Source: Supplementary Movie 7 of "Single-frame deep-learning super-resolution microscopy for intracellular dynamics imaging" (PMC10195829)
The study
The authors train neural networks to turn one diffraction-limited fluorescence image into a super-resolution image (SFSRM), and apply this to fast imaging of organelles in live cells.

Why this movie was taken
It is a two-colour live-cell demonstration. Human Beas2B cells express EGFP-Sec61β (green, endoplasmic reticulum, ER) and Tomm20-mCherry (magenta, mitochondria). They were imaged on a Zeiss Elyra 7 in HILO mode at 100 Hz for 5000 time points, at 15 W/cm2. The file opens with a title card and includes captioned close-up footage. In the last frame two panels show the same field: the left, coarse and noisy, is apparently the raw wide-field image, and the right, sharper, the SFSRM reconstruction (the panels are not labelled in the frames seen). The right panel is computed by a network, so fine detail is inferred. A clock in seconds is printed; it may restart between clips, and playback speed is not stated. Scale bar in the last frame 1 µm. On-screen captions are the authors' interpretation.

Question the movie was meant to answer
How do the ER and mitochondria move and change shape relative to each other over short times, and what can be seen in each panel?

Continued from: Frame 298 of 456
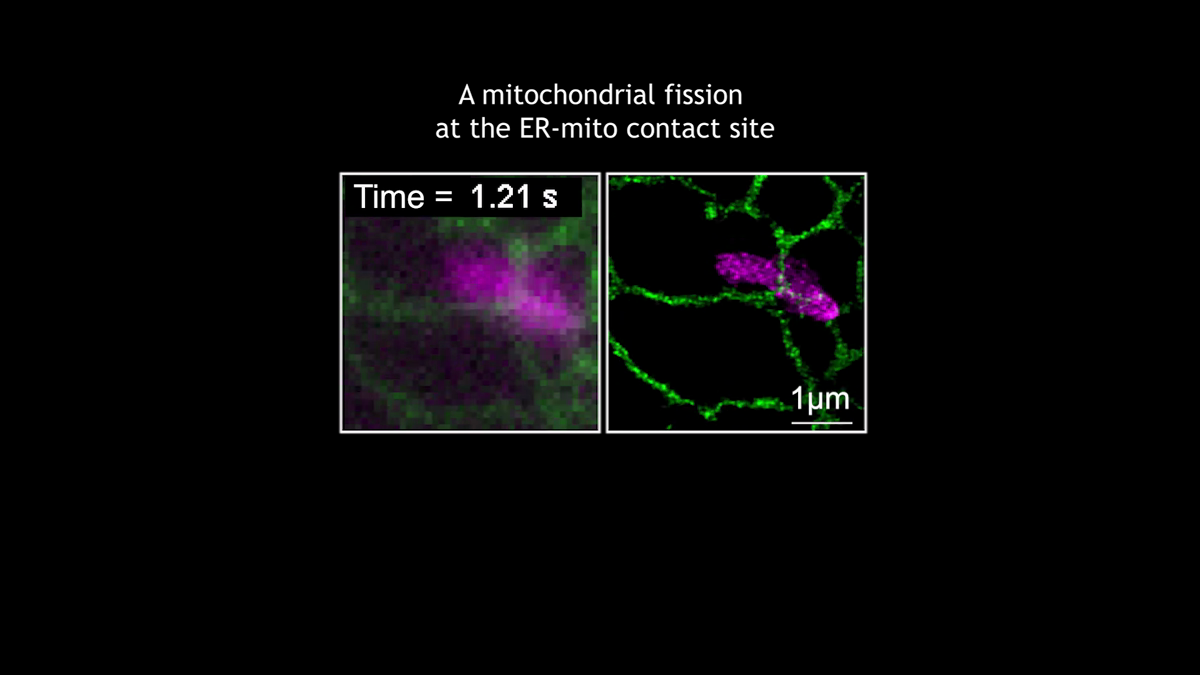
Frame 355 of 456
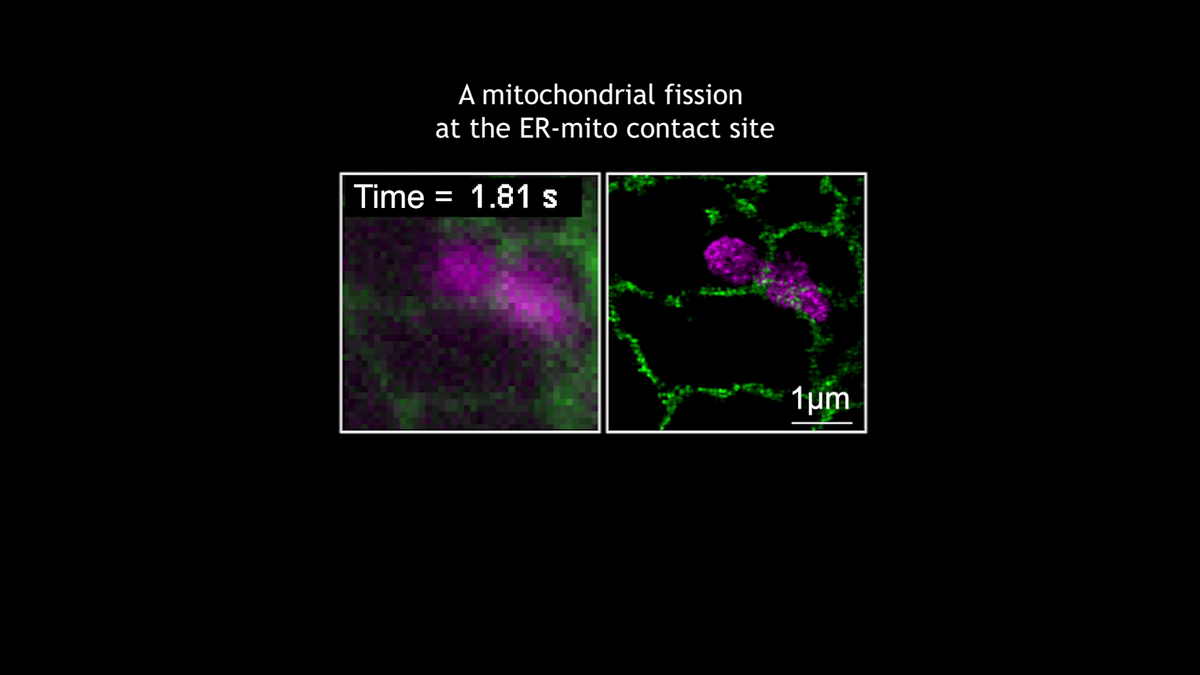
The mitochondrion narrows again at the ER crossing within 0.1 s, and this time the waist largely persists through 1.81 s, easing only briefly near 1.6 s. Its inner half rounds into a body about 0.8 µm across and ends roughly 0.2 µm farther from the crossing, while the outer half stays elongated. Two Tomm20 lobes in the wide-field panel support the narrowing. Tomm20 at the waist drops to about a tenth of the lobes' level for moments near 1.3 and 1.5 s, but signal still spans the site at 1.81 s, so fission is not complete.

Recurrence at the same place suggests a thin neck persisted through the apparent closure I described at 1.1–1.2 s, though touching mitochondria rocking apart remain possible. Rounding would fit membrane relaxing once nearly cut off, probably by Drp1.

The Sec61β patch stays with the inner end of the outer half as the inner body shifts away. This is suggestive of ER attachment to one prospective daughter, but overlap in depth could mimic it. Late breaks in neighbouring tubules again look like dropout.

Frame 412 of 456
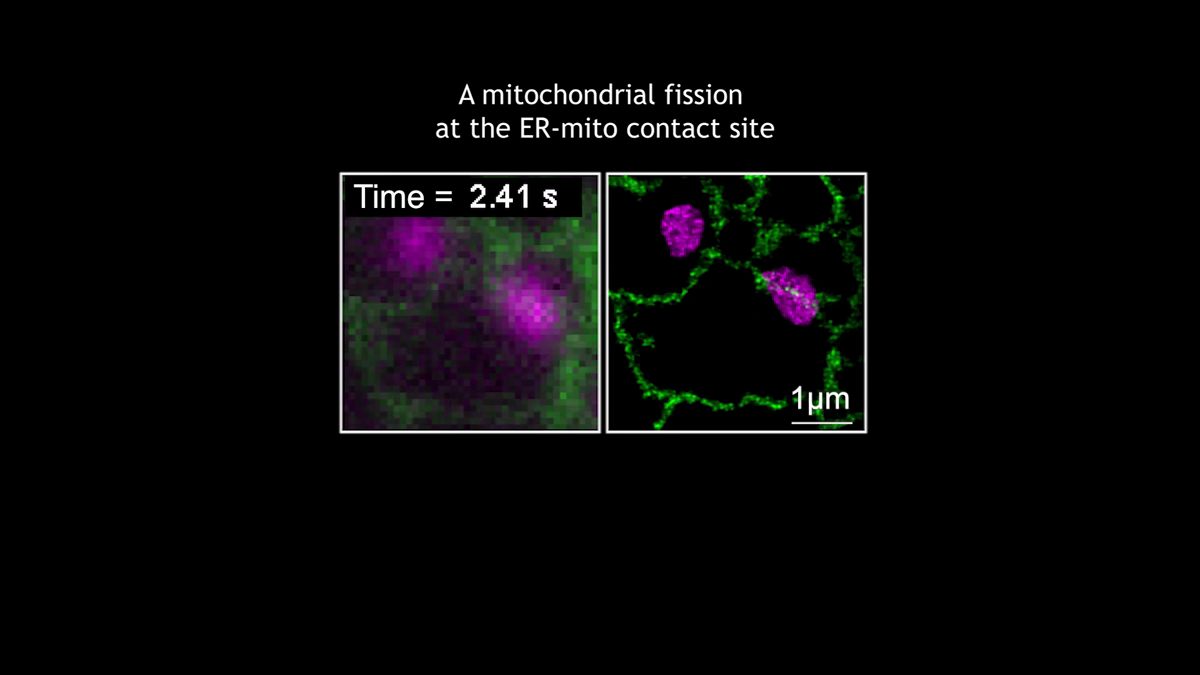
The mitochondrion now parts at the ER crossing, the strongest fission evidence in this movie. A tapering Tomm20 neck still reaches the crossing at 1.92–2.01 s, a gap opens between 2.04 and 2.10 s, and the daughters end about 1 µm apart, with two distinct lobes in the wide-field panel. The neck and the inner daughter's pointed tail, gone by 2.31 s, suggest stretched membrane recoiling after scission. This favours one dividing mitochondrion over two rocking apart, though a previously touching pair is not excluded. Drp1 probably made the cut, unlabelled here.

The inner daughter travels about 0.8 µm in 0.5 s, at up to roughly 3 µm/s, then stalls. An ER tubule lies against its leading side from about 1.88 to 2.2 s, just as it speeds away, so ER may be helping to draw it off; a motor, recoil, or ER that merely lies in its path could give the same picture.

Sec61β signal also stays at the inner tip of the outer daughter, which barely moves, so ER touches both daughters and could hold one while the other is pulled. The inner-side tubule bows toward the departing daughter and seems to join a neighbouring tubule, either dragged by the daughter or remodelling independently.

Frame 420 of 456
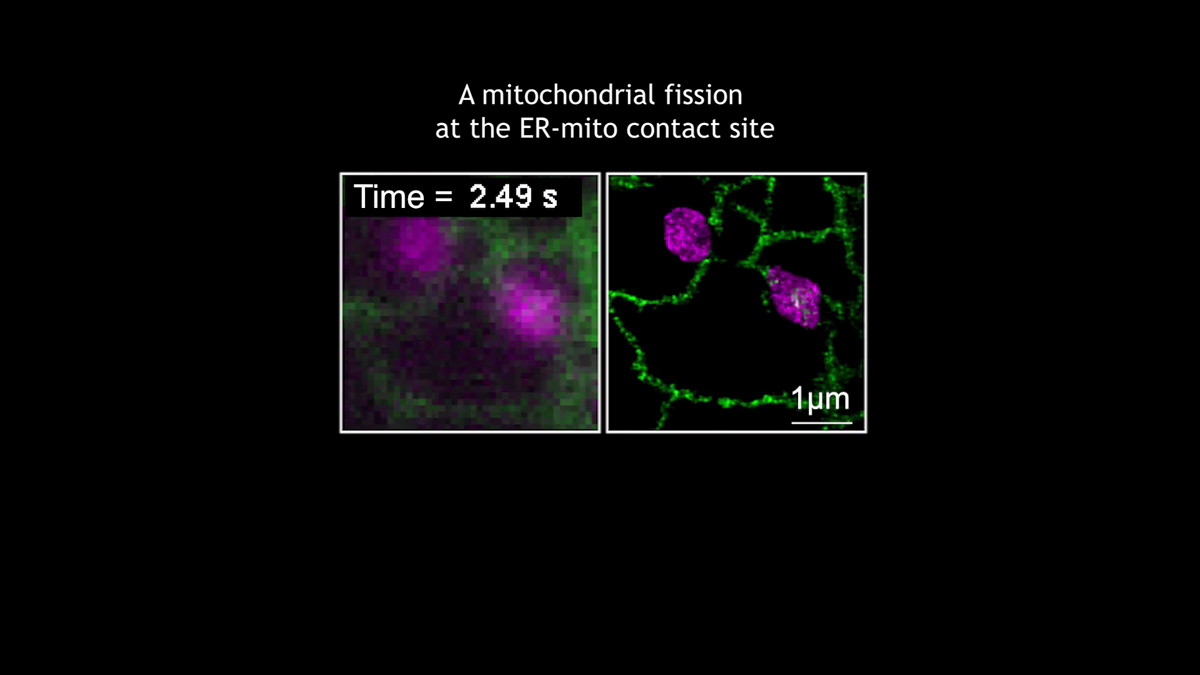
The two daughters stay apart over this 0.08 s, with about 1 µm between their facing ends and two distinct Tomm20 lobes in the wide-field panel. No neck returns as it did after the earlier partial separations, which modestly strengthens fission, although the interval is too short to show lasting independence. The inner daughter remains rounded and makes no clear net movement, so the fast displacement has stopped, perhaps because a motor paused or the stretched membrane has finished relaxing.

ER still lies beside the inner tip of the outer daughter, compatible with anchoring. The pale Sec61β overlap along that daughter's middle coincides with its brightest Tomm20 signal, so crosstalk or ER above or below could explain it.

The link I described between the inner-side tubule and its neighbour breaks and returns within hundredths of a second, so it is not reliable evidence of ER fusion; nearby patches resolving into tubules are equally uncertain.

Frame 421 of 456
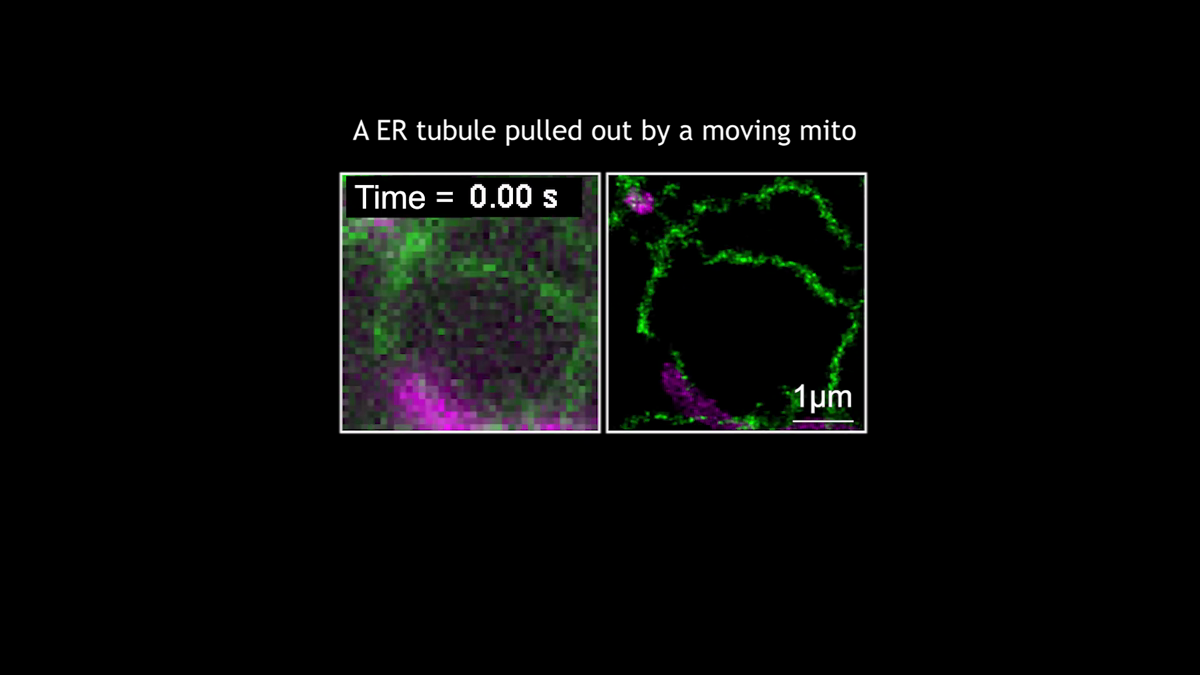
The cell is now shown in a different patch of peripheral ER, where a mitochondrial tip reaches into a mesh about 3 µm across, at the wide end of those in the lattice. One ER tubule runs down from a junction and seems to stop about 0.6 µm short of that tip, while a short Sec61β segment lies along the mitochondrion's flank. That segment may be the end of the same tubule, with the gap between them a dropout, or a separate piece of ER. The wide-field signal is too faint to decide. A small Tomm20 body also sits in denser ER nearby.

In other cells, ER tubules are drawn out by hitchhiking on motor-driven organelles through membrane tethers, by sliding with their own motors, or by riding growing microtubule tips. The captioned pulling has not yet happened. Hitchhiking would need the Sec61β segment to stay with the moving mitochondrion as a tubule lengthens behind it; independent movement along one microtubule could look similar.

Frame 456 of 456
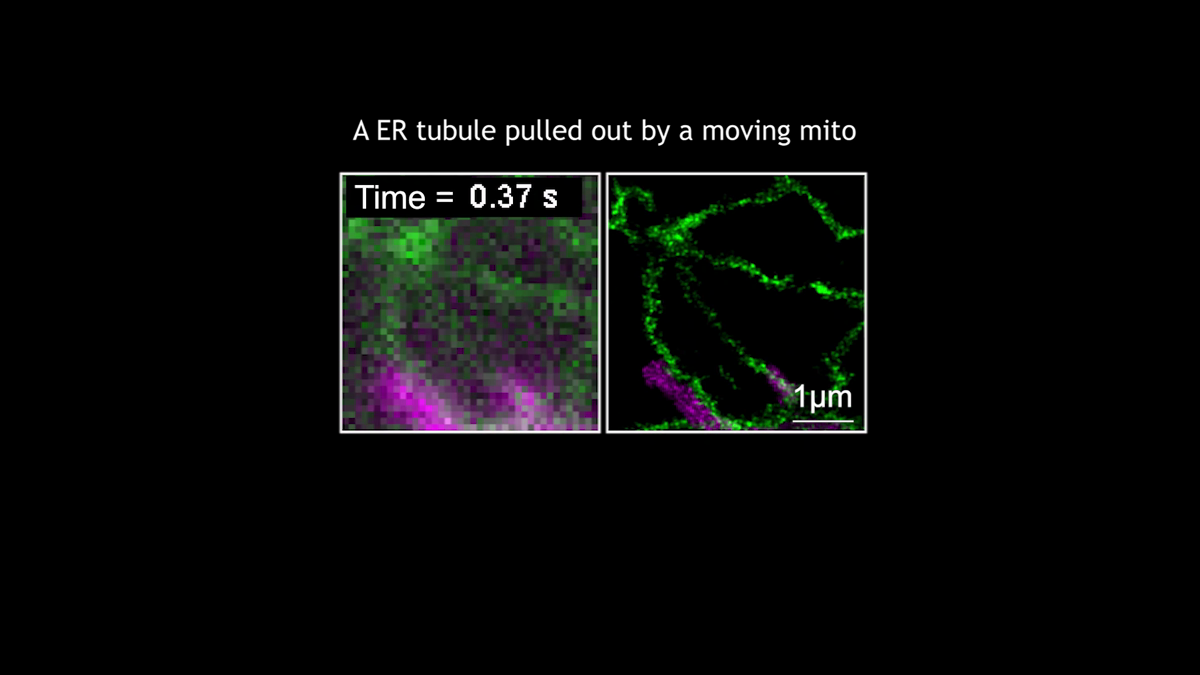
The peripheral ER extends a new tubule behind a moving mitochondrion, good evidence for hitchhiking. The mover is the small Tomm20 body from the denser ER, not the large tip I focused on, which barely shifts. It passes the junction, leaves the descending tubule at about 0.12 s, pauses in the open mesh from 0.16 to 0.21 s, then bursts across. Short Sec61β scraps trail it at 0.25–0.28 s, and by 0.30 s a thin strand links it to the junction, lengthening to about 2.5 µm by 0.37 s with its end still at the body. Co-movement over the last 0.1 s suggests a tether, though a tubule sliding along the same microtubule could look alike.

The body covers nearly 4 µm, about 10 µm/s on average and over 15 µm/s in the burst, well above usual kinesin or dynein speeds. The previous close-up's clock agreed with the survey's, so a clock error is unlikely; the stop-and-go course would suit release of stored elastic strain or a sliding microtubule better than steady motor stepping. The wide-field panel confirms the travel and the pause but barely shows the strand, leaving the strand's onset uncertain.

The descending tubule now runs unbroken along the large mitochondrion's flank, so the earlier gap was probably dropout.

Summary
In this Beas2B cell, the ER forms a dense perinuclear zone and an open peripheral lattice of tubules, and mitochondria thread through it. From other work, both organelles move on microtubules and are held together by protein tethers, none of which is labelled here.

In the survey clip (0.15 to about 50 s), the lattice kept its general layout while individual mitochondria straightened, curled, branched and travelled. A short mitochondrion near the outer edge was two bodies by 2.55 s, a hooked one lost its arm at 10–11 s, and a long thread parted between 43 and 44 s, all probably by fission. One drew out a thin tubule nearly 3 µm long at about 21–24 s.

The first close-up replays the outer-edge division at full frame rate. The mitochondrion, crossed by ER, narrowed at 0.7 s and nearly closed up by 1.1–1.2 s. It narrowed again from 1.3 s and parted at about 2.05–2.1 s, leaving its daughters about 1 µm apart. Drp1 probably cut it.

In the second close-up, a small mitochondrion crossed a mesh by 0.37 s, trailing a Sec61β tubule of about 2.5 µm, which suggests hitchhiking through a tether.

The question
The movie answers partly. Mitochondria bend, branch and travel through an ER lattice that largely stays in place (frames 25–183), but the two organelles can be coupled locally. A mitochondrion parts where ER crosses it (frames 184–420), and an ER tubule lengthens behind a moving one (frames 421–456).

The wide-field panel supports the separation into two Tomm20 lobes and the small body's travel. It barely shows the new tubule, and most fine ER detail comes from the reconstruction, where flickering breaks are unreliable. Neither panel resolves a contact gap, so attachment is inferred. One close-up of each event cannot show that ER caused the division or that pulling is common.

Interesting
First, the mitochondrion narrowed, largely reopened and narrowed again at one ER crossing before parting. Constriction may be reversible until Drp1 commits, though two touching mitochondria rocking apart is possible; the daughters touched again at about 28 s and separated, so touching does occur here. Confidence is moderate. Imaging Drp1 with a matrix marker, and photoactivating one half to test continuity beforehand, would decide.

Second, ER touched both daughters. Sec61β signal stayed at the inner tip of the outer daughter, which barely moved, while another tubule lay against the leading side of the inner daughter from 1.88 to 2.2 s, as it sped away. ER may hold one daughter and help pull the other. Confidence is low to moderate, because depth overlap or ER in the daughter's path could mimic this. A split-fluorescent contact reporter, volumetric imaging and tether knockdown would test it.

Third, the small body covered nearly 4 µm at about 10 µm/s, with a pause and then a burst above 15 µm/s, faster than usual motor transport. The fission close-up and the survey agree in time, so a clock error is unlikely, and another Tomm20 punctum in the survey stepped 1.8 µm between images 0.3 s apart. Elastic recoil or a sliding microtubule might contribute. Such small bodies could also be mitochondria-derived vesicles, which Tomm20 alone cannot exclude. Confidence is moderate to high in the speed, low in the cause. Labelling microtubules and the matrix, tracking many such bodies and inhibiting motors would help.

